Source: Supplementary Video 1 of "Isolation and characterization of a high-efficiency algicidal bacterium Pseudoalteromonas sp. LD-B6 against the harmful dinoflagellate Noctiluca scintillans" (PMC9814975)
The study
The authors isolated bacteria from surface seawater collected during a phytoplankton bloom off Lianyungang, China, and tested whether adding them to cultures of the bloom-forming dinoflagellate Noctiluca scintillans affects the algal cells. The alga is the red, heterotrophic form, kept in sterilized seawater at 20°C with the green microalga Tetraselmis subcordiformis as prey. Cells of this species are nearly spherical and about 200 to 2,000 µm across.

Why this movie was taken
To record N. scintillans under an inverted microscope during co-culture with one isolate, Pseudoalteromonas sp. strain LD-B6. It appears to be a single-panel, transmitted-light view; no fluorescent marker or stain is described. The paper does not state the bacterial dose, frame interval, total duration or scale for this movie, and the first and last frames show no clock or scale bar. No untreated control is shown alongside.

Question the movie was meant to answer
Does the appearance of N. scintillans cells change during co-culture with LD-B6, and if so, how, where on the cell, and in what order?

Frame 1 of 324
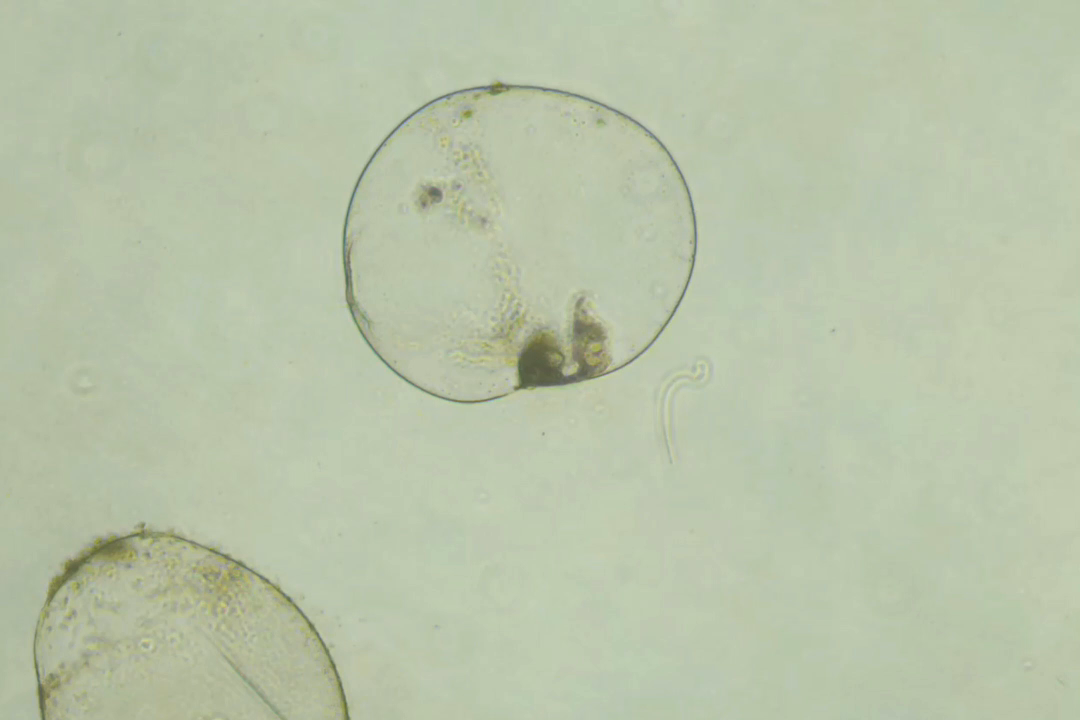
*Noctiluca scintillans* is a giant single cell, mostly a fluid-filled vacuole wrapped in a thin layer of cytoplasm and a flexible pellicle. In this species, ion regulation makes the vacuolar sap lighter than seawater and keeps the cell afloat and turgid. Cytoplasmic strands cross the vacuole from a dense mass near the mouth, where the nucleus lies, and a motile tentacle brings prey to the mouth. The experiment asks whether *Pseudoalteromonas* LD-B6 disturbs this arrangement. Members of this genus can release proteases and other algicidal compounds, but this view cannot show what LD-B6 secretes, and single bacteria are not resolved.

The complete cell still holds its volume: its outline is smooth and closed, its vacuole clear, and granular strands still run across it. Dark material packed against a flattened stretch of the margin is probably the oral cytoplasm with food vacuoles of *Tetraselmis*. On another side, the pellicle looks doubled or creased, which could be a normal fold or early slackening. A hooked, pale filament lies just outside, apparently unattached; it may be a shed tentacle. The neighbouring cell, partly out of view, is more granular, with particles stuck to its surface. Exposure time is unknown, so this may not be an untouched baseline.

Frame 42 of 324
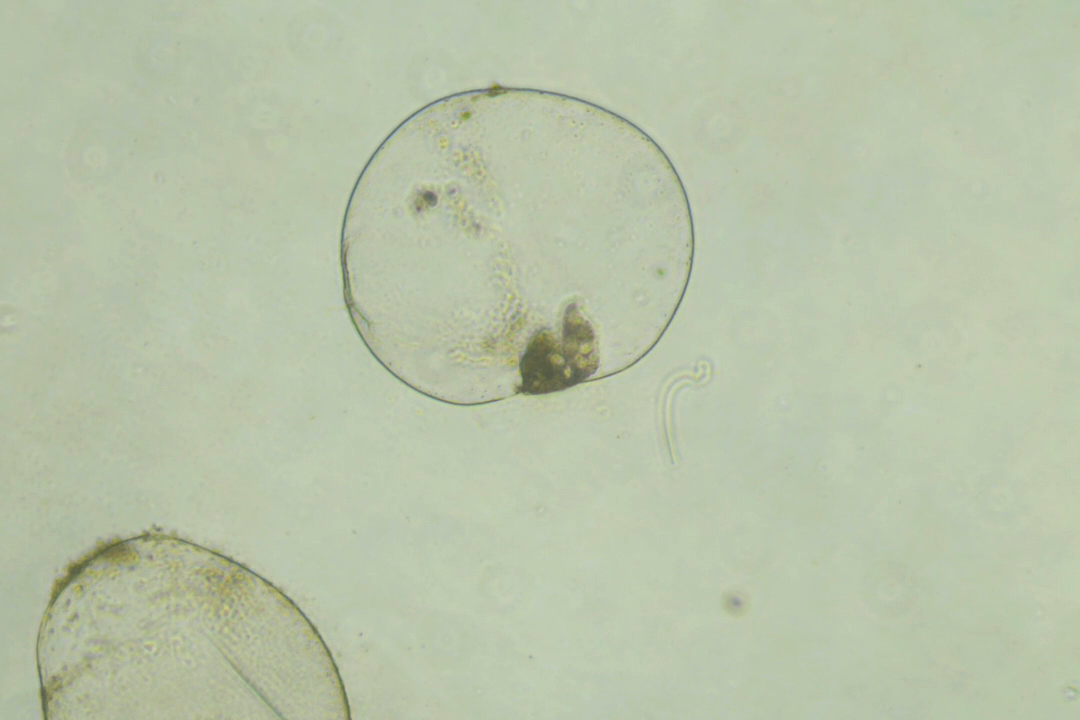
The cell's oral cytoplasm is pulling together, and the pellicle beside it is thinning, while the rest of the cell holds steady. The two dark lobes at the mouth-side margin start with a clear cleft between them. The cleft barely changes at first, then narrows and closes late in the interval as the outer lobe moves toward the other. They now form one compact mass with pale, vesicle-like bodies inside, on a shorter stretch of margin. Meanwhile a pale stretch of margin next to the inner lobe lengthens steadily, from about 2% to 3.5% of the cell's diameter, and small specks just inside slide away from that corner. The pellicle there is probably being stretched between its oral anchorage and the turgid wall.

Contractile fibres are known around the *Noctiluca* mouth, so local contraction is plausible. Ordinary feeding movement or early stress could also produce it, and without a control the movie cannot attribute it to LD-B6.

Cell diameter is essentially unchanged and the vacuole stays clear, so there is no sign of leakage. The side crease has not spread. The hooked filament stays still, which fits a shed, inactive tentacle, though its origin remains unproven. The neighbouring cell shows no clear change.

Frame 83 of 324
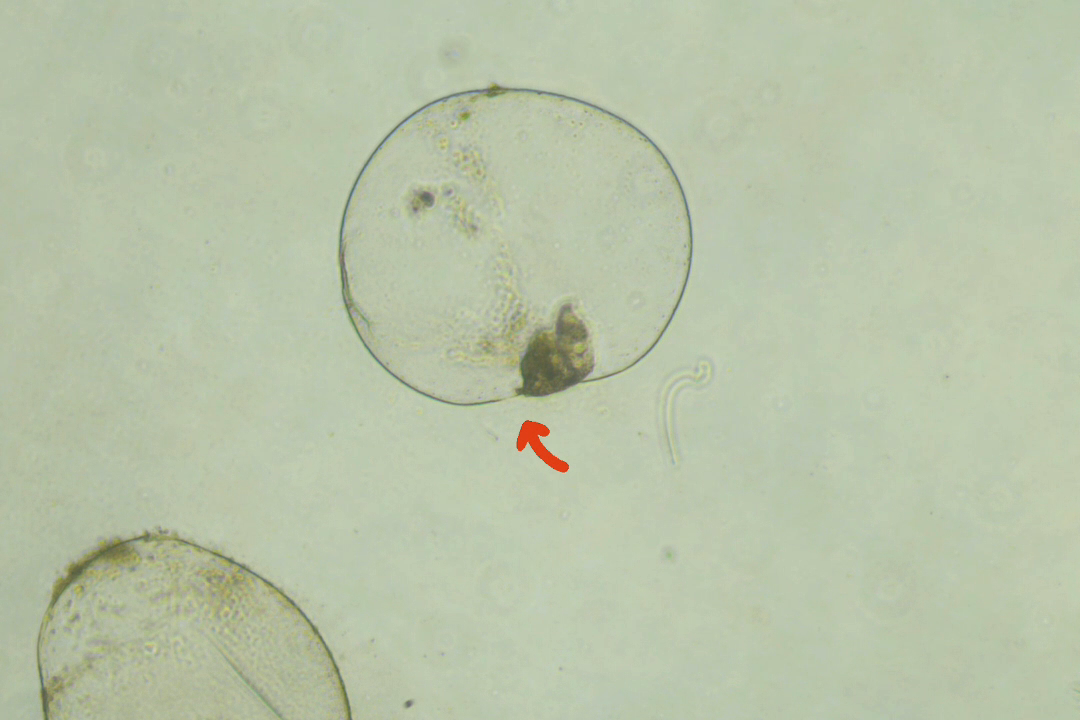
The cell holds its volume and keeps its surface closed while the margin beside the oral cytoplasm goes on thinning. After the earlier gathering, the dark mass stays anchored to the same stretch of margin and changes little in size. The bright gap at its base closes and some pale, vesicle-like bodies become harder to see, but others remain distinct, so the mass is packing slightly rather than becoming uniform. A small tilt or focus change could contribute.

The authors' arrow now marks the point where one corner of this mass meets the pellicle. The pale, thin stretch of margin leading to that corner has lengthened further, to about 4.5% of the cell's diameter. I see no gap or cytoplasm escaping there. A faint rod-like body drifts slowly away outside the nearby margin, but it is not seen to come out of the cell. The corner is a plausible weak point, because cytoplasm pulling inward at the mouth would load the pellicle locally; enzymes weakening it there would look the same.

Cell diameter, the granular strands and the side crease are essentially unchanged. The cell is therefore probably still osmotically sealed, and any effect of LD-B6 has not visibly reached the whole cell.

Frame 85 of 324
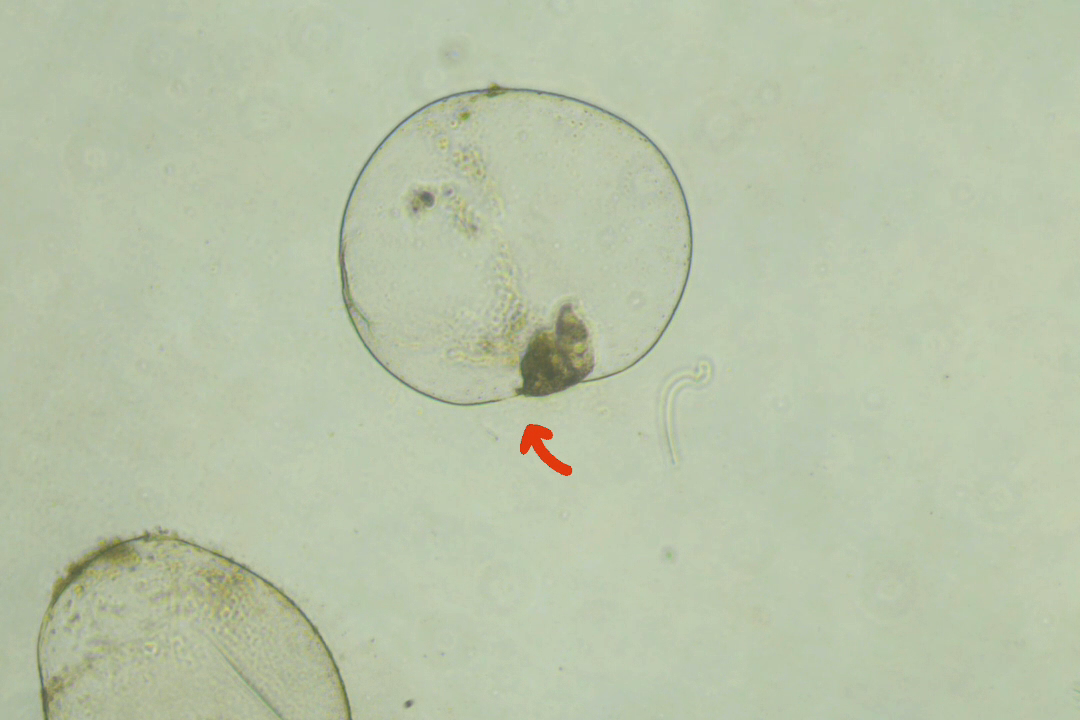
The cell does not visibly change over these two frame steps. The oral cytoplasm stays anchored to the same stretch of margin, and the vacuole, granular strands and side crease all hold their positions. The pellicle therefore still appears to be containing the sap. A large breach would probably let the cell slacken or cytoplasm escape, and neither is visible, although a very small leak could go unnoticed here.

At the marked corner, the dark cytoplasm tapers to a small point on the pellicle, and the adjoining margin is thinner and fainter than elsewhere. That faint stretch was short when the recording began and lengthened while the oral cytoplasm gathered, so it is better explained by progressive local stretching or weakening than by fixed oral-groove structure. Whether LD-B6 contributes cannot be told from this view.

Pale bodies, probably food vacuoles, remain distinguishable in the mass.

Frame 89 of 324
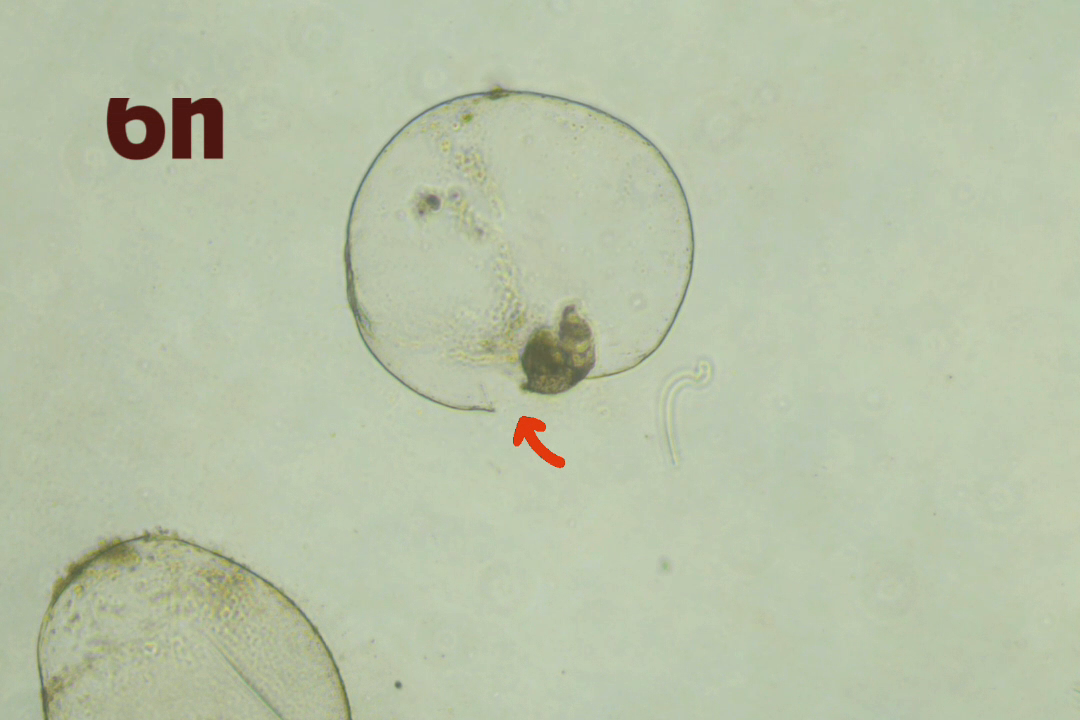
The cell's pellicle has now opened at the marked corner, where its margin had been thinning beside the oral cytoplasm. The margin is continuous at first, but one frame later it ends in a free edge, separated from the dark mass by a clear gap. The free edge first carries a small inward flap, then straightens and sits slightly outward, as a flexible envelope might when released under tension. Specks in the water move only their usual small step across the opening, so a long skip is unlikely and the pellicle probably gave way within one recorded interval. The emerging label probably reads 6 h.

The cell narrows by only about 1%, the crease on its side becomes denser, and the strands and oral mass stay in place. It is probably starting to slacken as sap escapes, but clear sap would be invisible and no cytoplasm is seen leaving. Bacterial enzymes weakening the pellicle, contraction at the mouth, or osmotic or handling stress could each contribute; the movie cannot separate them.

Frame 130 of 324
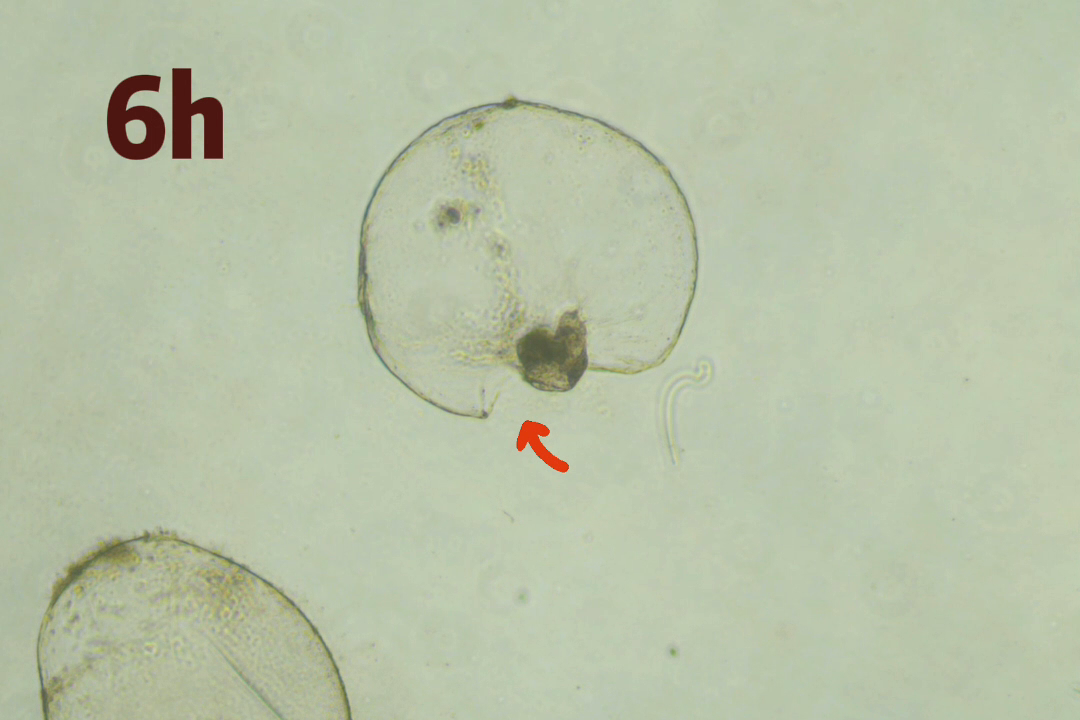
The cell is now slowly deflating around its opened mouth region, which supports the earlier reading that the pellicle there was breached. It shrinks gradually, losing another 2–3% of its width. The pellicle thickens and wrinkles along the creased side and becomes more uneven toward the top, as a flexible envelope would when the sap no longer stretches it. The free edge curls inward into a small hook and the gap beside the oral cytoplasm widens slightly, while the margin on the mass's other side sags into a shoulder.

The oral mass becomes more compact and its pale bodies less distinct. A dark inclusion in the vacuole shifts inward with the shrinking margin, so the cytoplasmic strands are probably still tethered and pulling. Sap loss and cytoplasmic contraction could both contribute.

No cytoplasm visibly spills out, and the slow shrinkage suggests gradual leakage rather than bursting. The neighbouring cell keeps its shape, so the collapse is local to this cell, but LD-B6's role remains untested here.

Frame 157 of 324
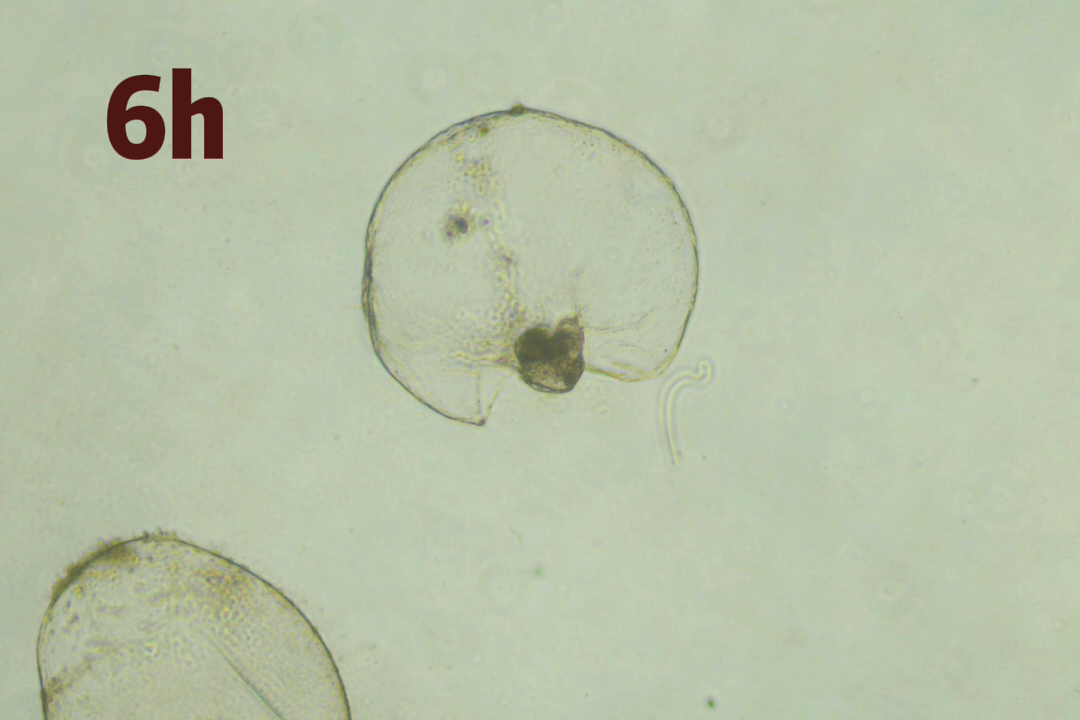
The opened cell keeps deflating slowly, and its pellicle is now folding rather than only shrinking. The wall opposite the mouth sinks slightly inward and flattens on one shoulder, and width falls by only about 1%. The lips on either side of the oral cytoplasm, however, move slightly outward past it: the free edge becomes a pointed, folded flap and the opposite shoulder sags further. The oral mass itself hardly moves, so it sits in a deeper notch. This fits an envelope that has lost turgor but is still tethered at the mouth.

Fine creases between the oral mass and the sagging shoulder become clearer, probably slack pellicle or strands under uneven tension. The dark vacuolar inclusion drifts further toward the oral mass along with the sinking wall, so residual cytoplasmic pull and passive collapse both remain possible.

The change is gradual, with no second rupture or visible cytoplasmic spill. Most of the pellicle stays intact, which argues against its wholesale dissolution at this stage. The neighbouring cell remains unchanged.

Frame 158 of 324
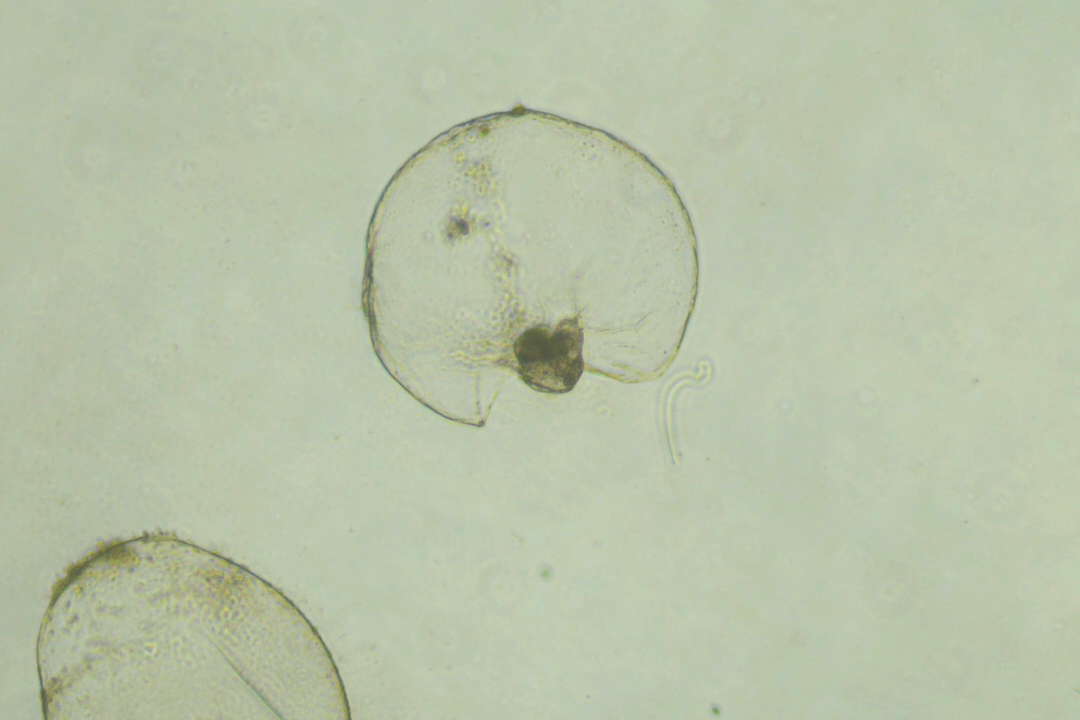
The opened cell does not visibly change over this single frame step. The free pellicle edge, the sagging shoulder and the notch holding the oral cytoplasm keep their shapes. The thickened side wall and the dark vacuolar inclusion stay in place too. A few small particles in the surrounding water do shift slightly, so the recording is running and the cell's stillness is probably real. This fits slow deflation through an existing opening, with too little sap lost in one step to move the envelope measurably, rather than fresh tearing or active contraction.

The 6 h label, now clearly read, disappears without any jump in the cell's form, so this is probably still the same 6 h sequence. If 6 h counts from the addition of LD-B6, the opening and slackening are seen around that time, but the label does not show that the bacteria caused them. The neighbouring cell also keeps its shape.

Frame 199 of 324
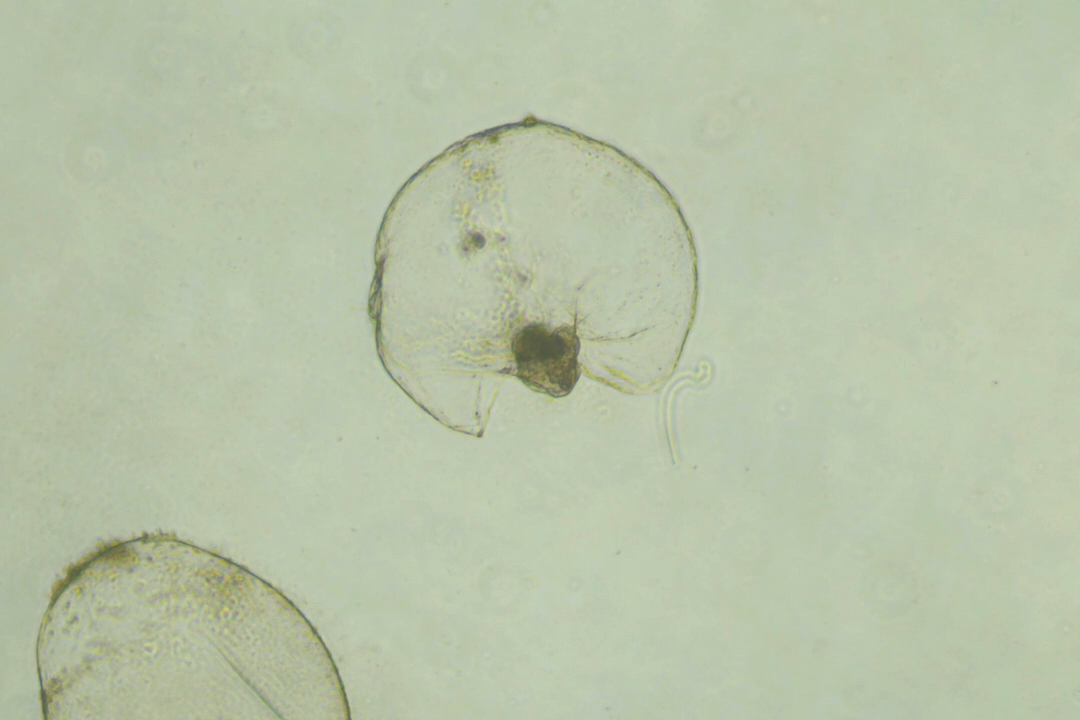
The opened cell keeps losing tension, and its slack pellicle is now buckling into folds. Its width falls by about another 2%, and the creased side puckers into a small raised fold, as expected when an envelope encloses less sap than its surface area allows. The wall opposite the mouth sinks toward the oral cytoplasm, while the free flap and the sagging shoulder both move outward past it. The oral mass shifts much less, so the notch around it deepens.

Creases radiating from the oral mass into the shoulder sharpen, suggesting that it still anchors the slack pellicle or remaining strands. The vacuolar inclusion moves toward the mass along with the sinking wall. Passive collapse around a tethered mouth explains this, though contraction, or some tilt of the cell, could add to it.

The oral mass stays compact, with no visible cytoplasmic spill or new tear. The neighbouring cell is unchanged, so a field-wide shift is unlikely.

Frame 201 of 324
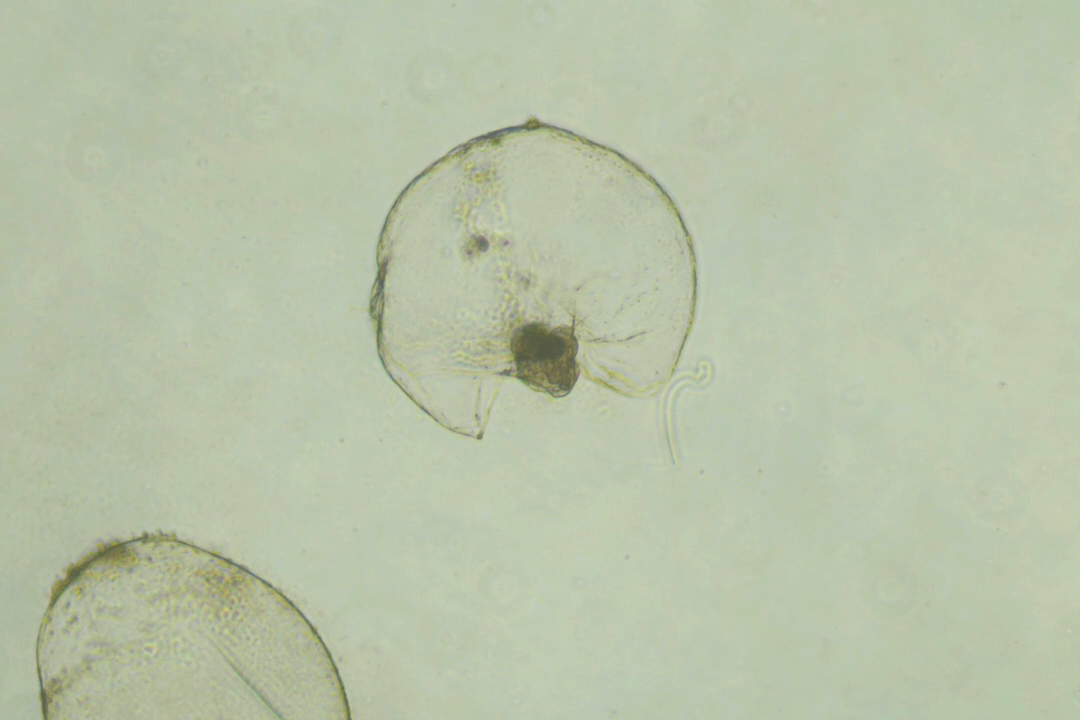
The opened cell goes on deflating, and over these two frame steps it sinks faster than before. It narrows by roughly 1%, whereas the previous 2% took about forty frames. Part of this is playback: through that slow stretch most images were shown about three times, while here every frame is new. Counted per recorded image, the cell still narrows about three times faster, so some true acceleration is likely if the recording interval stayed constant.

The wall opposite the mouth and the creased side both move slightly inward, and the vacuolar inclusion shifts toward the oral cytoplasm at each step, so this is consistent movement rather than flicker. The oral mass stays put and the free flap barely extends, which supports the earlier picture of a slack envelope collapsing toward a tethered mouth.

No new tear or cytoplasmic spill appears that would explain faster sap loss. Folding of a newly slack wall could let it give way more quickly at the same leak, and strand contraction may add to it. The neighbouring cell is unchanged, so a field-wide drift is unlikely.

